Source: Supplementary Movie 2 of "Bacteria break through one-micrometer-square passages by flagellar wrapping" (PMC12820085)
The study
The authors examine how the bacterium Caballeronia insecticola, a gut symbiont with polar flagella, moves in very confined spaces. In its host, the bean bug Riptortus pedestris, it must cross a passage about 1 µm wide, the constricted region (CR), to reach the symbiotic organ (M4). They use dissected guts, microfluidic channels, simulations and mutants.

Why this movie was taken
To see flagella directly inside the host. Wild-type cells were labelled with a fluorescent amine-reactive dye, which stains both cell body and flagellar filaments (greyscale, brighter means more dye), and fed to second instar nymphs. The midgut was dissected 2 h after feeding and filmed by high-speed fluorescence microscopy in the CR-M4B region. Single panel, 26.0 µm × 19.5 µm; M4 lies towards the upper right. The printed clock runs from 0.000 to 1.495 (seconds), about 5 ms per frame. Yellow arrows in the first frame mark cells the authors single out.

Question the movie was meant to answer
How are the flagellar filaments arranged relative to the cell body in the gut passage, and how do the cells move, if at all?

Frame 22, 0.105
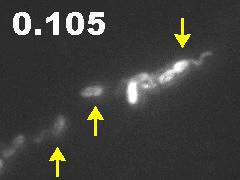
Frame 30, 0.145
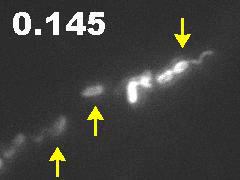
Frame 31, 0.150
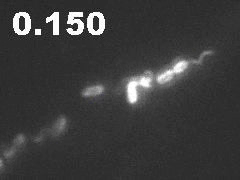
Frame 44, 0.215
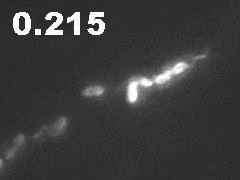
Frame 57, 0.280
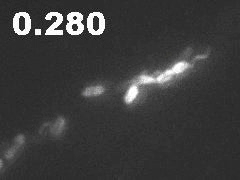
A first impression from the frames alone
Wave-like bands run along a wrapped-looking cell at about 20 per second while the cell stays in place. Frames: after the M4-side extension disappears onto the body, bright bands start near that pole and run rearward about every 0.05 s, and the body rocks by a few degrees at the same beat without advancing. Established: a wrapped helix in Pseudomonas putida pulls the cell with the flagellated pole leading (PMC5711944), so a rearward wave should give thrust toward M4. Inference: either drag or an obstruction balances the thrust, or the filament is stuck to the body and the whole assembly rolls as one unit, which also produces travelling bands. The equal beat of bands and rocking does not separate these. The first reading would mean wrapping is not enough for progress in the gut.

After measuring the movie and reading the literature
Wrapped flagellum turns but gut bacterium stays put
In a dissected bean-bug gut, one bacterium (of three examined) shows waves running back along its flagellum-wrapped front half about 20 times a second in two short spells while moving less than a tenth of a micrometre, whereas one wrapped cell in an artificial channel with a similar wave rate travelled at about 8 micrometres per second.

Caballeronia insecticola crosses a narrow gut passage with its flagella wrapped round its body like a screw thread. The first reader saw wave-like bands on one wrapped-looking cell that did not move. This report covers that one cell: 1 of 3 arrowed cells, two bouts, about ten cycles. Separate labels for body and filament, faster sampling and more host cells were not available, so the mechanism stays inferred.

The bands are real. A straightened kymograph shows oblique streaks running from the M4-facing pole to about mid-cell. In frames 31-73 they repeat at 20.3 Hz, about 1 um apart, moving rearward at 20 um/s; shuffling frames destroys the direction. A second bout at frames 170-232, missed by the reader, has the same spacing and 21.1 Hz. Between bouts the filament is a side loop and the wave is absent. Background and the lower-left cell lack the beat.

The spacing agrees with the wrapped pitch plotted in Fig. S6c, and the bands follow the wrapping event drawn in Fig. 1g. A turning wrapped filament is the natural reading. The reader's rocking is mostly the same signal seen twice: it sits on the front half, its phase runs along the cell, the rear pole is at noise, and a motionless body with a turning helix reproduces it. Against this, some beat signal extends behind mid-cell. A longer helix explains its sideways part, but the body rolling together with a stuck filament is not excluded.

The cell advanced about 0.01 and 0.04 um in the two bouts. For comparison, one wrapped cell in the 1 um channel showed rearward bands at 18-23 Hz while travelling about 8 um/s, or 0.34-0.40 um per band. A bulk cell of the same species banded at 52-66 Hz and advanced 2.3 um in 0.55 s. So here a similar wave rate went with almost no travel; three of three measured wrapped cells elsewhere (two C. insecticola, one C. megalochromosomata) did travel, and no second stationary case was found.

Why is untested: mucus or wall attachment, partial wrapping, or a locally wide lumen would all fit.

The paper reports wrapping in this movie, back-and-forth host movement and one-minute displacements. I found no wave rate or stationary wrapped cell in it. Wrapped bundles turning on stuck cells, at about 50 Hz, are known in Pseudomonas putida. What is left as new is one in-host example. Scoring band rate against advance in many host cells would decide whether it matters.

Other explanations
(a) Filament stuck to body, whole assembly rolls as one: about 12%, not excluded. For: would give identical bands; body-texture projection is modulated at the beat in episode 1. Against: filament lifts off at frame 74; rear-half asymmetry keeps its sign (-12.7, sd 4.7) and rear mean texture is unchanged between banding and quiet periods (corr 0.95-0.98), though part of that texture is axis tilt, so this is moderate evidence only. 
(b) Rigid body rocking causes the bands: about 2%; no antiphase motion at the rear pole. 
(c) Aliasing of about 180 Hz (reverse direction) or 220 Hz: about 4%; exposure not stated. The Q-1D cell filmed at 80 fps gives similar rate and direction, but a bulk C. insecticola cell gives 52-66 Hz, so the rate is not a constant of the species. 
(d) Flicker, compression, drift: very unlikely given background and lower-left-cell controls. 
(e) Causes of no advance, none tested: mucus or wall attachment; partial wrapping (wave mostly on the front half here, along most of the body in Q-1D); a lumen too wide for screw-like grip (a neighbour lies crosswise in the supplied frames); obstruction. Nearest cell ahead is about 2 um from the front pole (inference), so direct contact is unlikely.

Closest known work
Nearest, opened: PMC5711944 (P. putida): kymographs of wrapped bundles, and cells stuck to a coverslip whose body does not rotate while the wrapped bundle turns at about 50 Hz. Same: wrapped bundle turning on a cell that goes nowhere, read by kymograph. What remains new: the same state seen for a symbiont inside a dissected host passage, at about 20 Hz, with a travelling same-species cell for comparison (n=1 each). PMC12820085 (source, opened). Abstract only: PMC9021275 (model of wrapping versus hook and torque), PMC6158295 (Helicobacter wrapped bundles), PMC8092623 (motility in microfluidic confinement). Kuhn 2017 (trapped Shewanella) and the earlier RPE64 wrapping paper were not found by search and were not read; either could narrow what is new.

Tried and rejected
Rocking as an independent signal: not shown. First crop in a check missed the cell; redone in a check. Single-frequency centroid spectra stuck at the 8 Hz lower limit from slow drift; replaced by directional FFT with shuffles. Cross-correlation lags wrapped by a period and were not used. Rear texture as a test of body roll: inconclusive, with a result against it in episode 1. S10 track jumps at frame 193 (18 px), so only frames 1-190 are used for the rate; after it 13.1 Hz at 4.95 um/s. S10 wavenumber varies with window (0.53-0.87 per um), so an exact pitch match with the gut cell is withdrawn. Upper-right and lower-left gut cells: no clear wave.

